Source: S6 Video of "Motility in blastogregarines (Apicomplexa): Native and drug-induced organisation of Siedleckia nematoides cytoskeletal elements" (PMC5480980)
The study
The authors examine how the blastogregarine Siedleckia nematoides, a single-celled apicomplexan parasite from the intestine of the marine polychaete Scoloplos cf. armiger, moves. They treat living parasites with drugs acting on actin or microtubules and compare their motility and cell structure with untreated controls.

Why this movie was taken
It belongs to the actin-drug assays. Small pieces of host intestine with attached parasites were placed on a cavity slide in filtered seawater containing 30 μM jasplakinolide, a membrane-permeable drug that stabilises actin filaments and induces actin polymerisation. The caption gives 5 minutes of incubation. Single-panel, greyscale transmitted-light view with no fluorescent marker; parasites are attached by their apical (front) end to the host intestinal tissue. The first frame is much darker than the last. No clock or scale bar is visible in the two frames seen; frame interval and playback speed are not stated, and many frames are duplicates (about 172 distinct of 959).

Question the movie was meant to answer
How do attached parasites move soon after exposure to jasplakinolide, in the speed, form and regularity of their movement, and does this differ from untreated parasites?

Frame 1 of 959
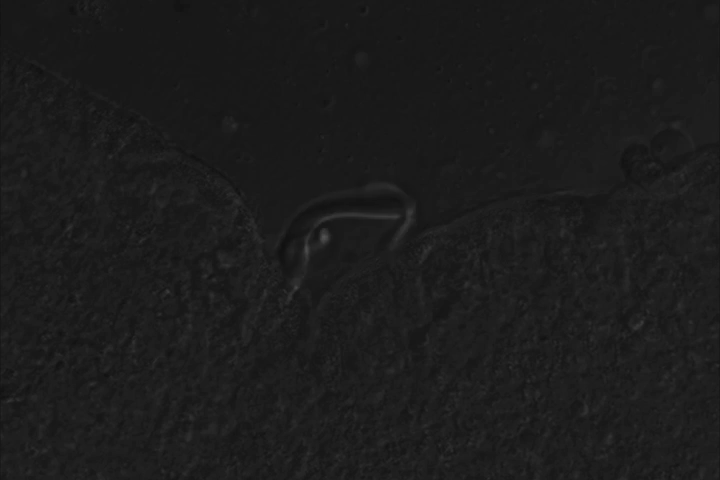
The system is a single-celled parasite, *Siedleckia nematoides*, anchored by its apical end to the gut lining of its polychaete host, with the rest of its body free in seawater. In other work, a sister species of *Siedleckia* moves by bending and twisting (PMC11500723), and related archigregarines with subpellicular microtubules swing like a pendulum or roll, whereas eugregarines glide with an actin-myosin system in the pellicle (PMC3849649). Subpellicular microtubules are therefore the likely bending machinery, with cortical actin perhaps stiffening or linking them. Jasplakinolide stabilises filaments and promotes further assembly, so it tests whether movement needs actin to turn over, or whether extra filaments slow or disorganise bending.

At this moment a parasite is strongly curved. From a narrow end set in a cleft between two lobes of gut tissue, probably its attachment site, its body arches outward and runs straight above the epithelium. A slender piece turns down toward the tissue at its far end. It could be the same cell bent sharply back, or a second cell crossing the first, because the straight edge stops where the bent piece begins. The smooth, elongate outline gives no obvious sign of collapse, and a rounded body inside the arch cannot be identified. One pose cannot distinguish an active bend from a held or passive one, so any drug effect must be judged from the following frames.

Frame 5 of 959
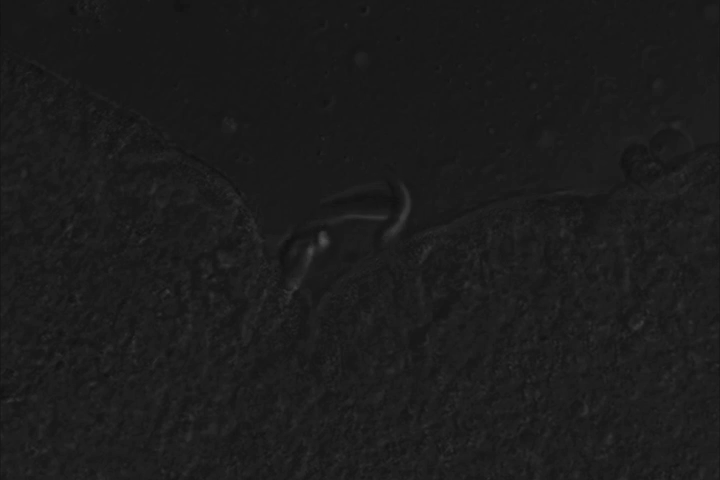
The attached parasites are still changing shape in jasplakinolide, so their cortex has not locked into one pose. The narrow end stays in the cleft and the surrounding gut tissue barely shifts, while the outer contour of the stretch just beyond the attachment drops inward. At the far end the bent piece has become a crisp crescent that now stands clear of the straight stretch, which ends bluntly just short of it. The gap makes a second parasite, lying along the epithelium, at least as likely as a sharp fold in one cell.

Because the two outlines change differently beside still tissue, active bending is more likely than drift or passive swinging. Probably the subpellicular microtubules can still bend the cortex, despite any extra actin assembled so far. Partial slowing remains possible, since the frame interval is unknown.

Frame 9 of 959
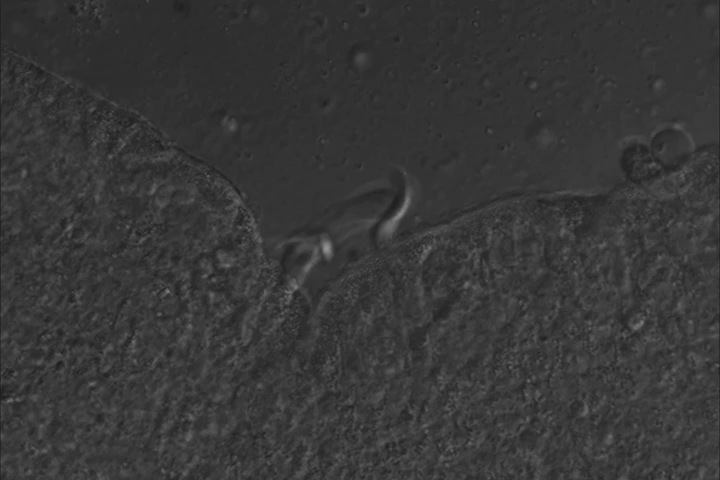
The parasites keep bending, and the outlines move in different directions. Near the attachment, the free body settles further toward the gut surface and fades, probably by turning or leaving focus. Farther out, the crescent raises its free end away from the tissue and opens into a longer, oblique curve. Its lower end is clearly outlined against the epithelium and separate from the faint stretch beside it, so it is probably a neighbour and not the far bend of the anchored cell.

The apical end stays in the cleft and the tissue edges hold still. Two bodies changing shape in different ways are hard to explain by tissue drift or a shared current, and favour active bending in each, probably through microtubules acting unequally around the cortex. Any jasplakinolide-stabilised actin has not abolished this flexibility, but the interval is too short to judge rhythm or slowing.

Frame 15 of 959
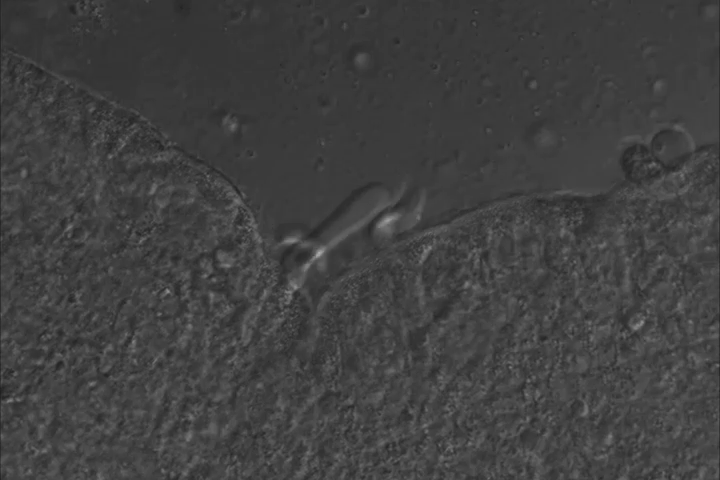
The anchored parasite straightens while a neighbour folds beside it, so both cells still reshape themselves in jasplakinolide. The stretch that had faded is now a firm, nearly straight club, slanting outward and widening from the cleft to a complete rounded end. Its return at full width fits turning or leaving focus and argues against thinning. Beyond it, the oblique crescent has given way to a rounded fold close to the epithelium with short, faint arcs. Because the club's rounded end is whole, this fold most likely belongs to the neighbour.

The tissue and larger particles in the surrounding water hold position, which makes flow a weaker explanation, though some particles may be stuck to the glass. Probably the microtubule-supported cortex bends and twists unequally along each cell, and any added actin has not made it rigid. A short curved piece beside the base also fails to connect to the club and may be a third, smaller body.

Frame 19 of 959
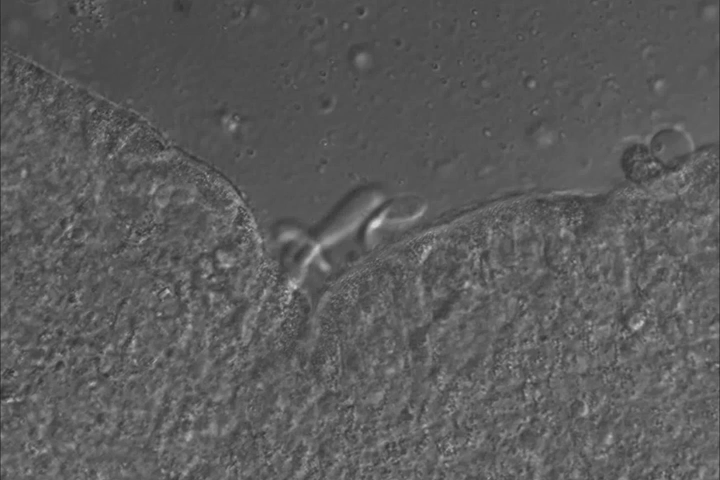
The neighbour along the epithelium is now doing most of the moving, while the anchored cell holds its course. The club keeps its slant and its narrow base stays in the cleft, but the folded body beyond it has opened from upright, faint arcs into a clearly outlined, slender loop lying almost along the epithelium. Probably its cortex is curling and twisting, with microtubules still able to bend it despite any added actin. The water particles change sharpness slightly, so a focus shift may explain part of the clearer outline, but not the loop's new direction.

Next to the attachment, a curved piece on one side and a short, blunt projection on the other appear to cross the base. They are probably the two ends of a short body lying across the anchored cell. Speed and regularity still cannot be judged.

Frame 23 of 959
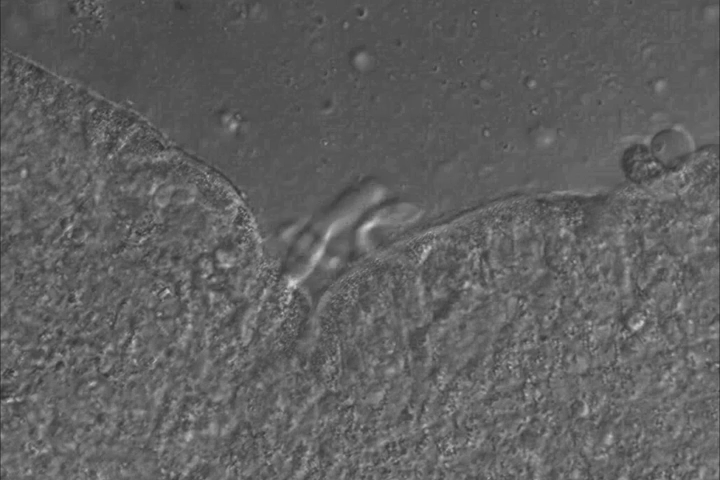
The bodies at the base are now the most active, while the club keeps its slant and the neighbour's loop stays close to the epithelium with only a small reshaping. The curved piece that crossed the base has broken into faint patches, and the blunt projection on the other side is a small blurred spot. Between them, the anchored cell runs as one gently sinuous edge from the cleft into the club.

The water particles and gut tissue hold position, so the crossing piece probably swung or rolled out of the focal plane and was not carried away by flow. Blurring between video frames could exaggerate its fading. Because the short piece and the anchored cell change separately, the base probably holds a small third parasite, though a fold of one cell is not excluded. Jasplakinolide has not visibly stopped bending in any of these bodies.

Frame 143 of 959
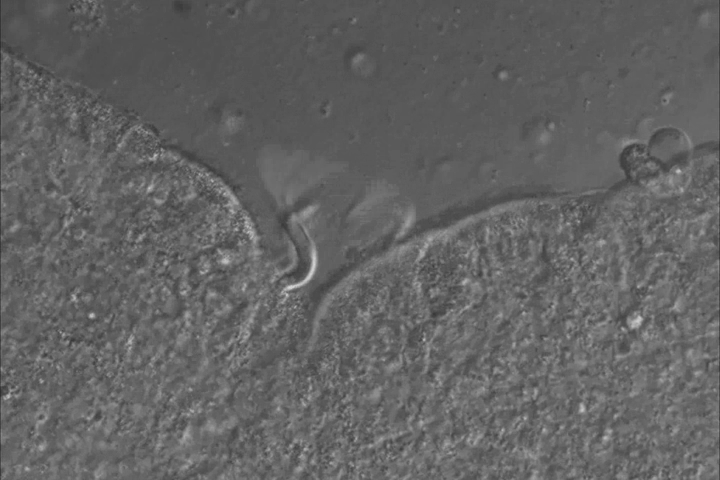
The attached parasites swing and bend through large angles in jasplakinolide, and the stretch nearest the anchored end has now reversed its curvature. A body first leans low over one gut lobe with its far end turned up, then rises into an arch. By the middle of the interval a straight, round-ended paddle extends from the cleft. Another arch forms, and the base is now a tight C bowed the other way. Its free part fades into a broad fan, probably from a fast sweep. Nearby water particles barely move meanwhile, so flow is an unlikely driver.

The arch returns after about 70 frames, and an elongate body reaches out along the lobe after the first one, so a rhythm is beginning to show. A cortex able to bend to opposite sides is not locked by added actin. Probably the bending side shifts around the microtubule-lined cortex, though how force is produced cannot be seen.

A short upright body repeatedly stands beside the base, and two elongate bodies diverge from it, so at least three parasites probably share this cleft.

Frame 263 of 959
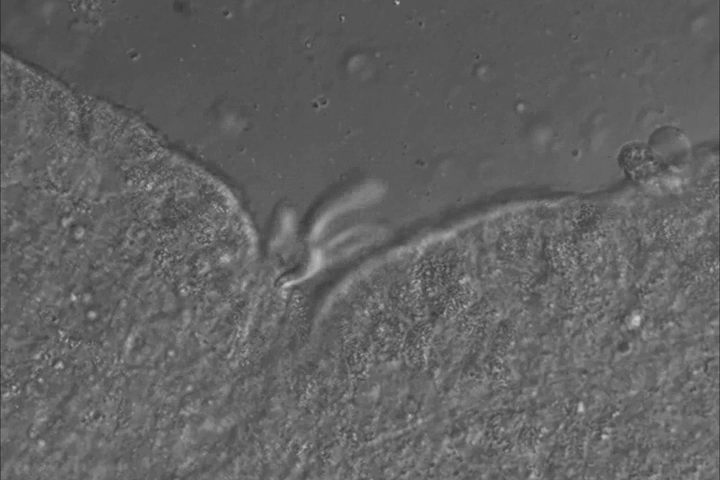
The main parasite swings back and forth from its anchored apical end in a repeated stroke. It curls toward one gut lobe, stands upright with its rounded end extended, arches over the opposite lobe, and then throws its free end back again while the base bows outward. Upright poses return about 60 frames apart, with no faster beat between them. Each sweep is fast enough to blur the free end, while the gut and water particles stay nearly still.

A second parasite repeats its own series along the opposite lobe: it arches, flicks its free end outward as a crescent, and then lies extended near the epithelium. Its crescents come roughly 70 frames apart. The main cell first stood upright well after a crescent, but by its second upright pose this delay has shortened. Separate rhythms and a changing delay point to self-driven bending in each cell more than to shared flow. A short body beside the base makes at least three parasites.

Probably bending alternates between sides of the microtubule-lined cortex, and jasplakinolide has not yet abolished it. Speed remains untested without a time scale.

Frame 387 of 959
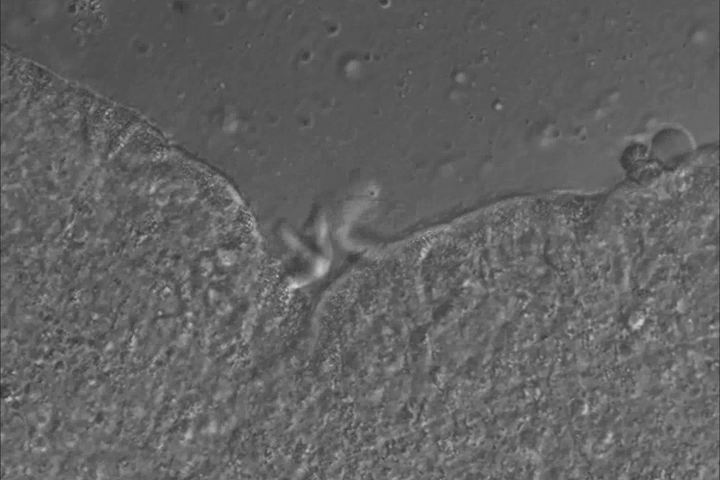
The main parasite keeps beating from its anchored apical end in a consistent order. It bows out over the opposite lobe while its free end recoils toward the first lobe, rises into a long, round-ended paddle, and leans toward the opposite lobe. It then recoils, stands upright and leans again. The two upright poses are similar in shape and about 60 frames apart, so there is no sign of progressive contraction or slowing of the rhythm.

The second parasite also repeats its stroke along the opposite lobe. It lies low, arches away from the tissue, shifts the arch outward until the tip flicks up, extends, and kinks back toward the cleft. Its crescents come about 70 frames apart, slightly slower than the main cell. The main cell now stands upright only a few frames after the crescent, much closer than before. Such drift is expected if each cell times its own beat; strong mechanical or fluid coupling would tend to hold the delay constant.

The base appears crossed or twisted during both extensions, but a short neighbour overlaps it there. Probably microtubule-supported bending and torsion combine, while the cortex stays elastic despite jasplakinolide.

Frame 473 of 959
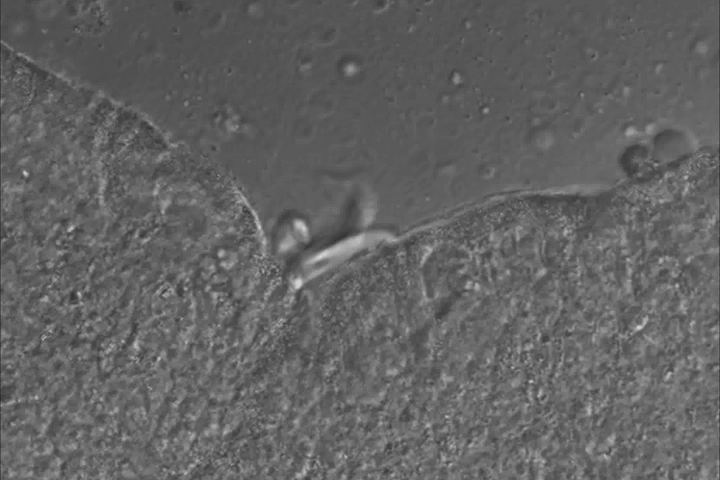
The main parasite still bends widely and keeps the order of its strokes. It recoils with its free end over the first lobe, rises obliquely, stands upright, leans toward the opposite lobe, bows out at the base, and recoils again. The recoil returns after a little over 60 frames, as before, so the beat remains regular. The nearly straight body now lying along the opposite lobe is probably the second parasite, starting another arch after its own earlier one; both cells are visible at once, the main one blurred above it.

The second parasite's arch and outward flick recurred during this interval, again close to the moment when the main cell stood upright. Its S-shaped arch should therefore not be read as a changed pose of the main cell.

The short neighbour curls into an open ring, straightens, folds and arches without a clear repeat, which favours self-driven bending over shared flow. Its small, rounded profile now may be an end-on view, especially as focus has shifted, so I would not call it contraction. Probably the microtubule-lined cortex switches bending side flexibly, with no visible stiffening from jasplakinolide.

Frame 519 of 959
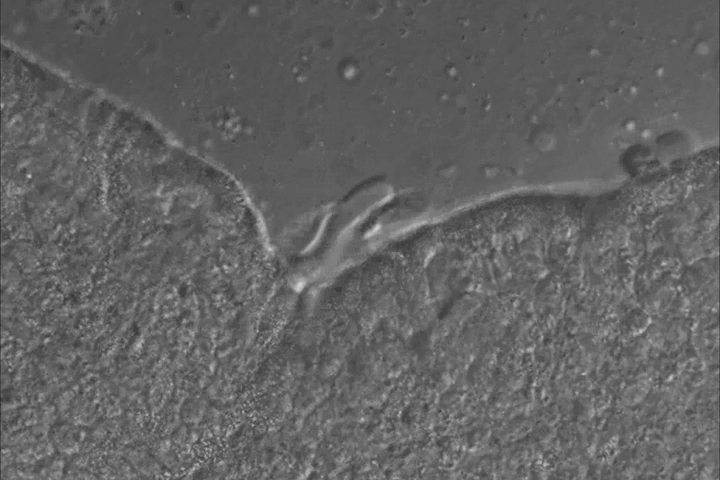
The second parasite passes a bend outward along its body, so jasplakinolide has still not visibly locked its cortex. From the flat pose it bows upward near the base and forms a deep S whose arch brings the far end down to the opposite lobe. The arch then shifts outward, its descending limb becomes a crescent, and the tip lifts until the cell lies extended along the lobe. The same arch, crescent and extension have occurred in earlier strokes about 70 frames apart, which supports an outward-moving bend more than a chance overlap. Its basal part fades, so the bend cannot be followed along the whole cell.

Meanwhile the main parasite stands upright as a broad, pale paddle, then leans toward the opposite lobe. It now reaches upright at about the same time as the crescent, whereas it followed the crescent clearly earlier, so the two strokes have drifted into step.

By the end, several bodies lean nearly parallel along the same lobe. The drift of phase explains this alignment without coupling, although crowding or fluid forces could add to it. The short body beside the base folds and straightens; focus has also shifted.

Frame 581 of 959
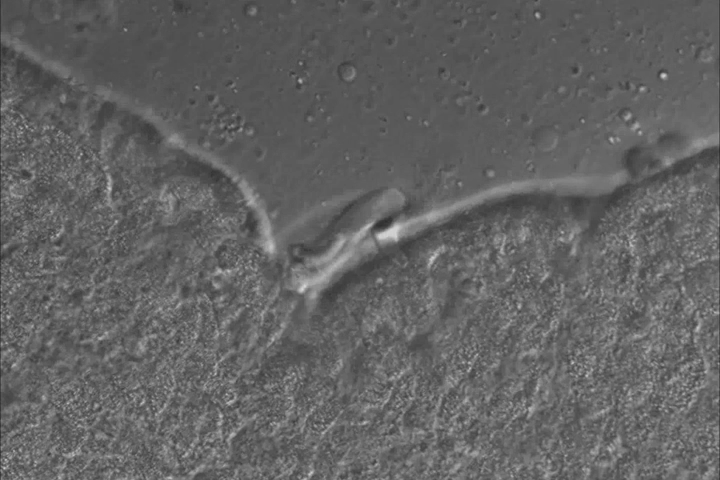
The attached parasites still bend sharply and re-extend in jasplakinolide, but over this interval they work mostly along one gut lobe. From the parallel lean, the main cell lies low with its far end turned upward, flattens, and rises into a broad arch over the others. It then extends again as a round-ended paddle. This near return after about 60 frames, and the smooth re-extension, argue against lasting contraction or a locked cortex.

Beneath the main cell's arch, the second parasite goes through its own stroke. It lies low, bows into an S, then flicks outward as a bright crescent beside the main cell's complete rounded end, about 70 frames after its previous crescent. The crescent and rounded end are therefore two cells, and the outward-moving bend belongs to the second one. Beside the base, the short neighbour arches, folds and curls on its own course.

The main cell does not throw its free end back toward the first lobe here. The focal plane has moved, blurring the epithelial edge and making bodies paler, so part of a stroke may be out of view. Crowding or an early drug effect could also explain it, and this interval cannot separate them.

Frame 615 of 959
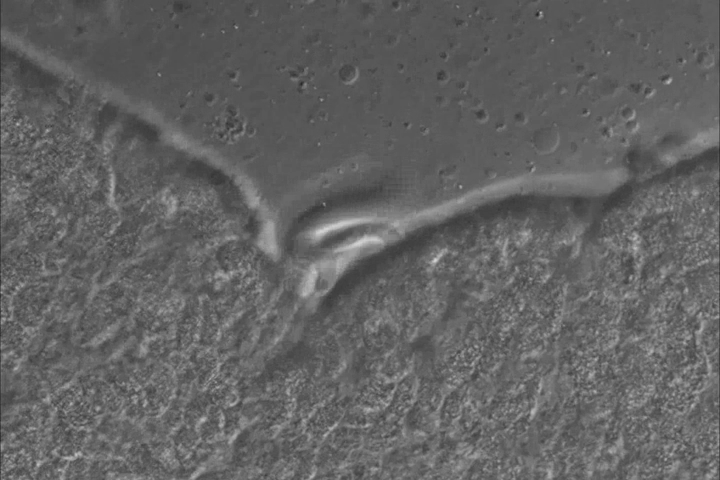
The attached parasites keep reversing their curvature in jasplakinolide. From the extended paddle, the main cell turns its far end sharply up while the stretch below stays along the opposite lobe. The raised part then leans down in stages as the kink eases, and by the end low arches bowed away from the tissue replace it. The change is too uneven along the body for a rigid swing. The main cell passed through an upturned end, a lean and an arch in the same order about 60 frames earlier, so this is probably the next beat. Its microtubule-lined cortex has again shifted its bending side, and stabilised actin has not visibly locked it. The second parasite lies low and begins to bow beneath it; overlap and refocusing make the final arches hard to assign.

At the base, a short body curls into a tight ring as the raised part leans, then looks more compact. The ring resembles its earlier curl, from which it straightened, so recurrent bending is more likely than a lasting drug-induced contraction. No throw of the main cell toward the first lobe appears in this stroke, which focus and crowding could explain as well as jasplakinolide.

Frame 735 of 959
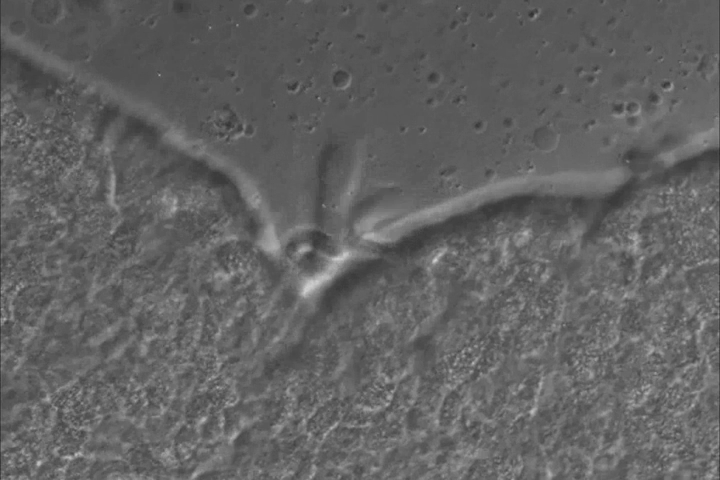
The main parasite again throws its free end back toward the first lobe, so its stroke has not become one-sided in jasplakinolide. From a low lean it rises upright, leans out as a clear round-ended paddle, and kinks so that the free half points back over the cleft while the lower half stays along the opposite lobe. It then stands upright once more. The two upright poses are about 60 frames apart, with no faster beat between them and no loss of reach.

The second parasite twice hooks over the opposite lobe, flicks outward as a crescent and lies extended. Its hooks are about 70 frames apart, and the first coil is tighter. The main cell now reaches upright about 30 frames after each crescent, no longer together with it. Two rhythms sliding past each other favour independent timing in each cell.

A small rounded profile appears at the base with both upright paddles. Contact, fluid forces or folding could link them, and its dark, curved outline between these poses argues against lasting contraction. Probably the microtubule-lined cortex repeats its bending and torsion against an elastic recoil, despite stabilised actin.

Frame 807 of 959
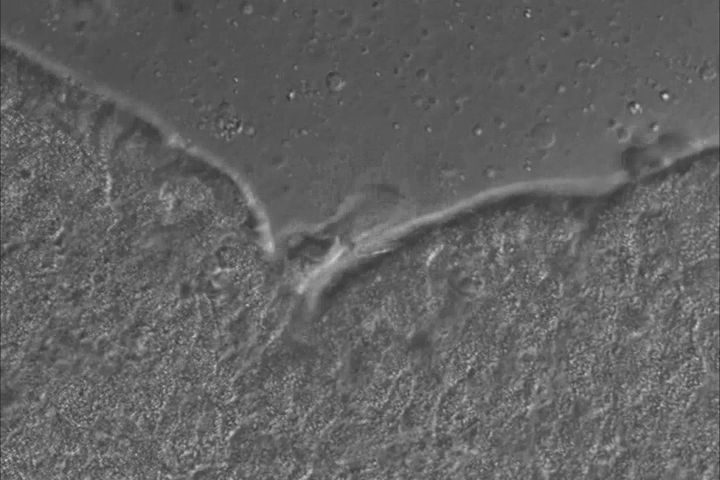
The main parasite completes another beat in jasplakinolide, including a second throw of its free end back toward the first lobe. The raised paddle tips toward the opposite lobe and leans, a rounded far end turns sharply back over a kink, and the cell then extends obliquely about 60 frames after its last upright pose before fading into a low, sinuous fold. The throw also comes about 60 frames after the previous one. Recovery from so tight a kink indicates a cortex that is still elastic, with microtubules probably bending and twisting it despite any extra actin.

The second parasite arches below the paddle, flicks its crescent outward, and lies along the lobe before folding into a hairpin. Its crescent follows the last by roughly 65–70 frames, close to its earlier rhythm.

This time a low arch lies at the base during extension, and a compact dark profile appears as the main cell comes down. That weakens a pairing of the rounded profile with the upright paddle, so any coupling is loose. The final fold is faint, partly because focus has shifted, and need not mean weaker bending.

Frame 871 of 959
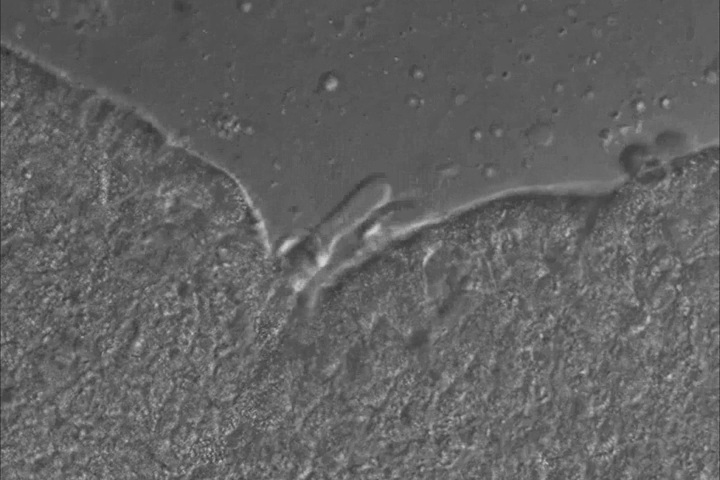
The attached parasites recover from the faint low fold to full extension in jasplakinolide, so that fold was not lasting weakening. The main cell lies low and oblique, rises into a long upright paddle, holds near that posture for several images, and then leans obliquely with a smooth outline. The upright pose returns about 60 frames after the previous extension, and a lean follows it as in earlier strokes, so both order and spacing persist.

Below it, the second parasite arches over the opposite lobe, shifts the arch outward, and flicks its tip up as a crescent, then extends along the lobe. The arch and the upright paddle are separate in the same images, which confirms two long cells. The main cell is upright almost together with the crescent, whereas it lagged by about 30 frames two strokes ago, so the two beats continue to drift relative to each other.

A rounded body at the base appears before the paddle rises and persists with it; contact, fluid coupling or folding of one cell could explain that. Probably microtubule-supported bending still works against an elastic cortex. The main cell does not recoil to the first lobe within this interval.

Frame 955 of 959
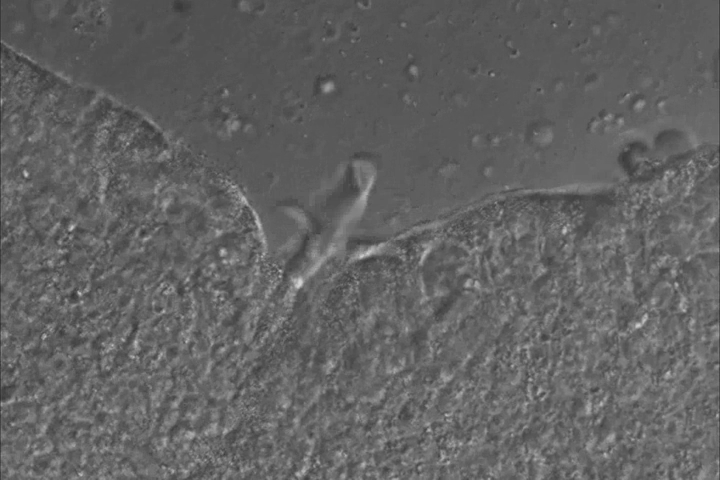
The attached parasites keep bending, twisting and re-extending in jasplakinolide almost to the end of the movie, so their cortex stays flexible throughout. From the oblique lean, the main cell bows at the base, its blurred tip sweeps across, and its free half swings back over the first lobe's side of the cleft. This recoil resembles the earlier ones and shows that the cell still reaches toward both lobes. It next leans out as a long, pale paddle, and finally rises steeply with its end apparently turned over, probably a twist along a flattened cell.

Beneath it, the second parasite lies low, forms a strong arch over the opposite lobe, and carries the bend outward. It flicks up a slender crescent about 70 frames after its previous one, extends, and folds back toward the cleft. Its rhythm has therefore persisted from the early frames without clear slowing.

At the base, a small body curls tightly, then extends with its tip bent toward the first lobe, following neither long cell closely. Probably microtubule-supported bending and torsion continue despite added actin. Regular strokes rule out an obvious loss of rhythm in this period, but their true speed cannot be set without a time scale.

